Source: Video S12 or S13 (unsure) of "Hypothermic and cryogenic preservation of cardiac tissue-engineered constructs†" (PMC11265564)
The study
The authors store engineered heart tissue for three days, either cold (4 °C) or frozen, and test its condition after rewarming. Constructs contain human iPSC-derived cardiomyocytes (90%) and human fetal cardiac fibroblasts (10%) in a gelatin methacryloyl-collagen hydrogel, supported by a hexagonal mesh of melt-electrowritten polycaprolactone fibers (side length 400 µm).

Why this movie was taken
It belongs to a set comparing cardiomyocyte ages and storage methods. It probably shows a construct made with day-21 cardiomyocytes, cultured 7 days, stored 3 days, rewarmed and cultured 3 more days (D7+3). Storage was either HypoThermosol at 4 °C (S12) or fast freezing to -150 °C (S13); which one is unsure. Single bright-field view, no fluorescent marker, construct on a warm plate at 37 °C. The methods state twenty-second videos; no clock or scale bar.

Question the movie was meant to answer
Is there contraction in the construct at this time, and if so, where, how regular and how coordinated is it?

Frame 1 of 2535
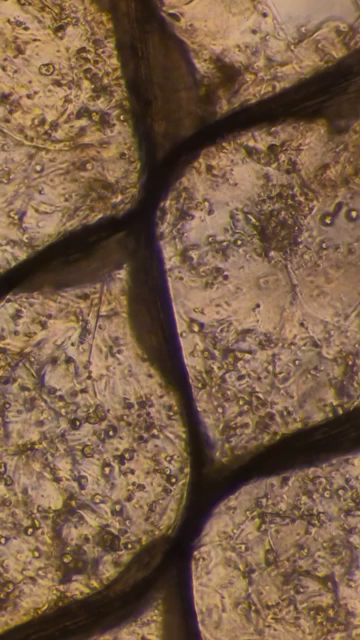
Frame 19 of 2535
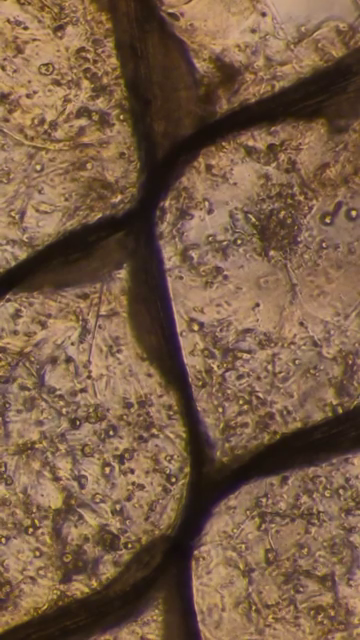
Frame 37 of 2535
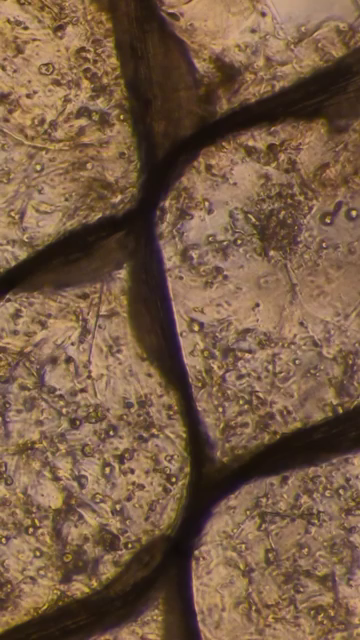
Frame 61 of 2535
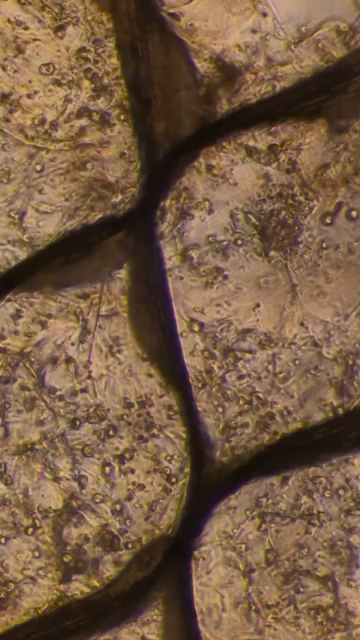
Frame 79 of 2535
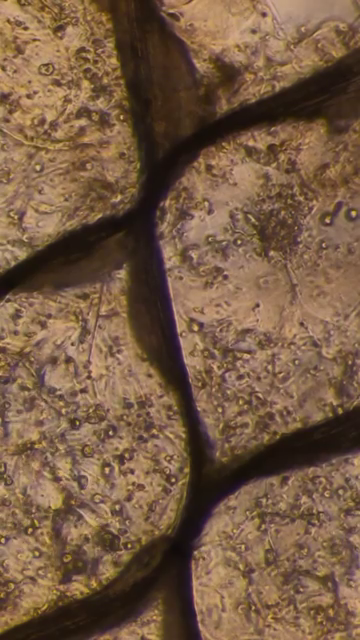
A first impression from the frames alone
Two steady rhythms pass through every relative phase without capture. The local group contracts 38 times (about every 66 frames) while the whole field swings 32 times (about every 78 frames). They meet near frames 461, 885, 1320, 1716 and 2186, then slip apart. If both are living tissue, the movie is a natural phase-response experiment: each source meets the other at many phases of its cycle. Coupled pacemakers normally shift each other's timing near coincidence, and none is resolved at five-frame sampling. The meetings are 6 to 7 local beats apart, so this is not simple 5:6 or 6:7 locking. Weak phase pulling of a few frames could still be hidden. Complete electrical isolation inside one small construct would be informative about how islands survive storage. Whether storage caused it is unknown.

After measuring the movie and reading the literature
Two heart-cell rhythms share one construct without locking
In one movie of a stored and rewarmed piece of engineered heart tissue, a small patch beats 38 times while the whole view swings 32 times, and the two drift past each other five times without locking, although the vertical part of the swing comes early just before the patch fires.

Electrical isolation, the part of the idea that would matter most, cannot be tested here: the movie shows motion, not voltage. The flat-plot test of independence also fails for one component of the motion.

What is seen. A small group in the lower-left pore beats 38 times while nearly everything else swings 32 times. Each rhythm is regular, with interval SD below 2 frames in the cleanest signals. The group gains more than five cycles on the swing, always in the same direction, with no capture at 5 of 5 meetings. The observation stands.

Is the swing tissue? It is mostly a small rotation and translation, so nothing in view need cause it. Its twitch-like shape, its different horizontal and vertical timing, and its absence in three other movies favour contraction outside the view pulling the mesh. This is inference.

Do the rhythms shift each other? The group's intervals vary with swing phase by about one frame, not significantly. Simulated pulls of two frames were found in 40 of 40 runs in either direction; one-frame pulls were often missed. The far horizontal swing has a flat upstroke; its downstroke and the top strut do depend on local phase, weakly, as expected when two movements add. For these signals interaction terms are no better than nulls.

The vertical swing is different. It normally rises about 9 frames after the horizontal. In all 6 of 32 field beats that begin shortly before the group fires, that lag is only 0.6-5.1 frames; the other 26 are all longer. The vertical moves 5 frames earlier, the horizontal less than one. Adding the two movements explains only a small part. Interaction terms exceed the null in nearly every case, 0-1 of 65 reaching them, but narrowly. Altered force transmission is one reading, a second, weakly pulled vertical source another, and residual crosstalk is not ruled out.

How general? Different rates coexist in 2 of 5 other movies, including the probable unpreserved control, where the patch is near half rate. Storage need not be the cause, and free slip was tested in this movie only.

The paper describes clustered and unsynchronized beating and plots only rates and single calcium transients. Drifting delays between unlocked engineered tissue and host are published, as are hiPSC-CM phase response curves. This is a measured new case of a known kind.

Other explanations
(1) Stage, camera or pump motion makes the swing: about 8%. For: nearly rigid, no source in view. Against: rotation, differing x and y time courses, twitch-like waveform, no such swing in s014, s008, s003.
(2) Timing dependence is linear addition of local movement to the tracked field. Adequate for horizontal signals: interaction is reached by 36-44 of 65 nulls, sidebands 0.008-0.022. For the vertical about 25%: local rhythm is 9-15% of it and simulated crosstalk of 14-25% gives R2 0.45-0.67; against, sidebands 0.07-0.10 where simulated crosstalk has a 95th percentile near 0.03, and the additive model misses most of the lag change.
(3) Electrical or stretch-mediated pulling of a separate, later vertical source: about 20-25%. For: 6 of 6 beats early by about 5 frames, phase-modulation sidebands worth about 2.4 frames. Against: the horizontal moves only 0.8 frame, and the waveform changes shape.
(4) 5:6 or 6:7 locking: about 3%. Against: steady slip, meetings 6-8 local beats apart.

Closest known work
Nearest opened: PMC12477673 (passages): engineered heart tissue grafted in rabbit heart; when not entrained, both rhythms are regular and the delay drifts, in some traces with intermittent coupling. Same drift; differs as graft against host, with calcium and ECG. Left as new: the drift inside one mesh-supported hiPSC construct after storage, measured from motion, and the change in vertical lag. PMC11265564, opened: unsynchronized clusters, no phase analysis. PMC3123623, opened in passages: cardiomyocytes joined by fibroblasts synchronise and lose synchrony; separated cells beat independently; single cells on a chip. PMC12900431, opened in passages: measured phase response curve of hiPSC-CM spheroids and modulated parasystole; optogenetic stimuli. PMC5797104 and PMC8313529, abstracts only: mechanical entrainment theory; mechanical communication of spheroids.

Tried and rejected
Regressing the affine field out of the local signal degraded timing (local SD 6.5 instead of 1.9 frames), so its significant phase dependence was discarded. Whole-field rotation was replaced by regional dx and dy because the components disagree. Up- and downstroke shifts cannot separate crosstalk from reset, since the field pulse lasts about half a local cycle (inference); second-harmonic sidebands and an additive model were used instead. Rotation alone gave interaction R2 0.225, reached by 1 of 65 nulls. With 15 nulls it did not exceed the maximum. The FIR residual was not relied on. The phase window 0.65-0.81 was chosen after seeing the data; the circular-shift test does not use it. Simulated pulls were sinusoidal only; a pull confined to a narrow phase was not simulated.

